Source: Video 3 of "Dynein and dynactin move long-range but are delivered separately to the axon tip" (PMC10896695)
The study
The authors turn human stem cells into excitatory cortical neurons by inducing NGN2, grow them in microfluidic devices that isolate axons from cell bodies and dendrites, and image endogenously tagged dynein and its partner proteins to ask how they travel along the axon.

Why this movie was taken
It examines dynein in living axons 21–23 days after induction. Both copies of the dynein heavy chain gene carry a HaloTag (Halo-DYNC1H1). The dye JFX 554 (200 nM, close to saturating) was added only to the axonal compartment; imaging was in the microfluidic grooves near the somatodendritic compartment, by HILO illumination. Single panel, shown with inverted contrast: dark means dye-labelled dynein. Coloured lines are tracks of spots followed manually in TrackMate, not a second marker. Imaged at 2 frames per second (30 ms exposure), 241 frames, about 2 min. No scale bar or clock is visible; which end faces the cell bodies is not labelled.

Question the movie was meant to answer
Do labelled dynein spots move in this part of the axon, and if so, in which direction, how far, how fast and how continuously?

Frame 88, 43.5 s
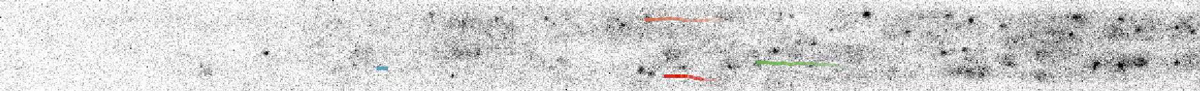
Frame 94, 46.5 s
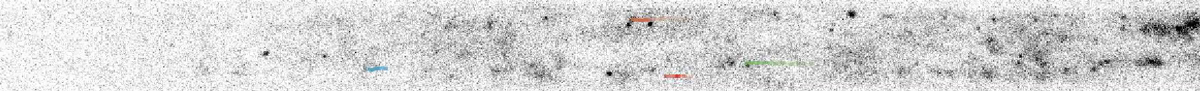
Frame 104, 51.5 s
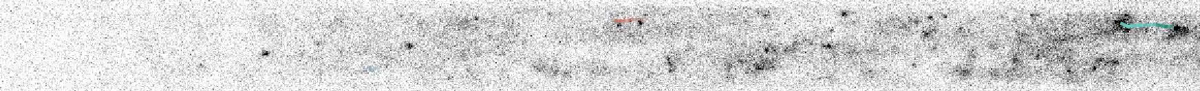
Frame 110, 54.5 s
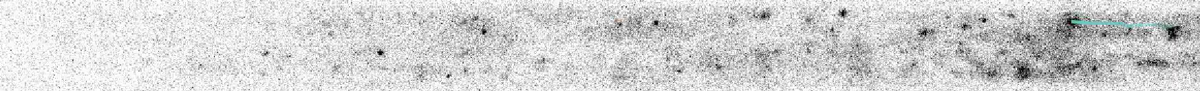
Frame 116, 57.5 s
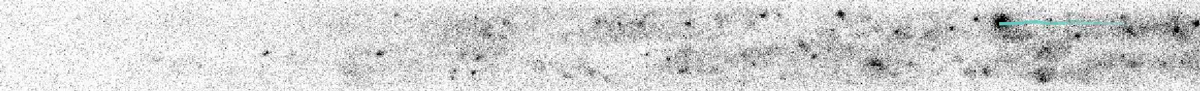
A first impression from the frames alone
A slow run in the direction opposite to the traffic decelerates and then parks for at least 15 s instead of returning. Seen: an untracked punctum keeps almost the same position across the groove while moving toward the dense end from about 33 s. It slows over the run (roughly 7 length units/s early, under 2 by 57.5 s). A punctum then sits on and off at the same place at 57.5, 61.5, 62.5, 65 and 72 s. The notes report the run and its stop, but not the long parking or the gradual slowing. Known: axonal dynein must be delivered outward, mostly slowly. Inference: this could be slow kinesin-linked delivery ending in capture of dynein on a microtubule or the cortex, in contrast to retrograde complexes, which pause and restart in their original direction. Passive tether recoil or two different puncta remain possible.

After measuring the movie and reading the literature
A dynein spot creeps outward, pauses, creeps on
In one movie, one labelled dynein spot in a human axon moves 9-10 micrometres against the traffic at about an eighth of the usual outward speed, brakes within a few seconds, sits still for over half a minute and then edges forward briefly before it is lost.

What is not tested comes first: nothing here identifies the motor, the cargo or the direction of the microtubules, and there is no second dynein movie of this assay. What follows concerns one punctum in one movie.

That punctum is real. Linked frame by frame, it can be followed from about 32 to 95 s in the lower part of the groove. It moves away from the direction taken by all the tracked dynein spots, covers 9-10 µm by the paper's scale bar, and stops. Run and pause each beat all 40 scrambled controls and join without a gap. The field does not drift and bright fixed spots stay put, although the control nearest in height is weak and none is proven to lie in the same axon.

Two details change. The slowing is not a smooth decay: the spot goes at about 0.5 µm/s, then 0.35, briefly faster again, and brakes near 55 s. An exponential, as a relaxing tether would give, is the worst of four fits. And the halt lasts over 30 s but is not shown to be final: at 92.5 s the spot edges outward by 0.6 µm and is then lost, perhaps by bleaching or focus. The claimed contrast with retrograde complexes, which pause and restart the same way, is weakened.

The most likely cause, an inference, is slow active outward carriage with a long pause. The speed counts against a simple match: it is about an eighth of the 3.47 µm/s reported for anterograde dynein and under half of the 1 µm/s of kinesin-1-linked dynein. As dye was given at the axonal end, this dynein probably came inward first, so it is a poor witness for delivery from the cell body. A retrograde run in a looped axon, or a ride on a larger slow structure, stays open.

None of the five other movies opened shows the whole pattern. The dynactin movie has one short outward move followed by a hold of at least 6 s, and another that turns back. An automatic census listed outward candidates in every retrograde movie, mixed with jitter, so slow outward creep cannot be called special to dynein.

The authors' kymograph of this movie, Fig. S3 D, already shows the curve and pause faintly; Fig. S3 E leaves it untracked and the text is silent. Their 10 µm cut-off may exclude it. Endogenous dynein that moves outward with pauses is published (PMC11420169). What remains is one longer, slower example of a known behaviour.

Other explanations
1. Retrograde run in an axon that loops back in the groove, about 18%. The speed is at the low end of the paper's retrograde range (0.3-5.0 µm/s) and retrograde dynein pauses for long here too. No loop is seen; polarity is unmarked, so not excluded.
2. Ride on a slow larger structure or local stretch of that axon, about 14%. Fixed spots in the groove do not move, but none is proven to lie in the same axon, and the nearest control is weak.
3. Capture or tethering at a microtubule end or the cortex, about 10%. The low jitter fits; the later outward step argues against permanent capture, not a temporary hold.
4. Passive tether recoil, about 2%. Exponential slowing fits worst and speed rises again at 49-52 s.
5. Two puncta or linking error, about 1%. Run and park join and beat all 40 nulls each.
Variant of the main reading: reversal of the blue-tracked retrograde spot, below 5%. They cross near x≈590 at about 32 s, but in lanes some 4-6 px apart, and the blue spot carries on inward.

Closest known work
Nearest: PMC11420169 (opened), endogenous Halo-dynein in rat axons. Same: outward segments, reversals, and pauses between two outward segments. Differs: its MINFLUX traces last up to 3 s and 1.6 µm, with similar speed both ways. Its widefield kymographs may hold longer runs; I did not see its figures. What is left as new: one slower, longer outward run with a pause of half a minute.
PMC4893161 (opened): kinesin-1-dependent outward dynein, short events at about 1 µm/s, population drift mostly 0.01-0.05 µm/s. Differs: this run is longer and slower than those events, motor unknown.
PMC10896695 (source, opened): fast anterograde dynein; this trace is in Fig. S3 D, unremarked.
Not opened, leads only: PMC7873188, vesicle precursors pausing at microtubule ends; PMC6579510, mitochondria with slow and fast states that mostly resume the same direction after a pause.

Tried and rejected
Drift and groove-wide shift (fixed spots stay put). Two puncta (nulls). Exponential recoil (worst fit). Reversal of the blue-tracked spot (different lane, it continues). Inward return as the spot parked at x≈634 from 96 s: that spot is already at x≈660 at 93 s while ours is at 688. Automatic line census: of the top 22 candidates listed per movie, outward ones were 3 in the main movie, 7 in V4, 5 in V5 and 11 in V6, mostly at the 2 px/s floor. It mixed jittering spots with slow runs, so it gives no rate, but it does not show that outward creep is special to this movie or to dynein. A first census returned no output.

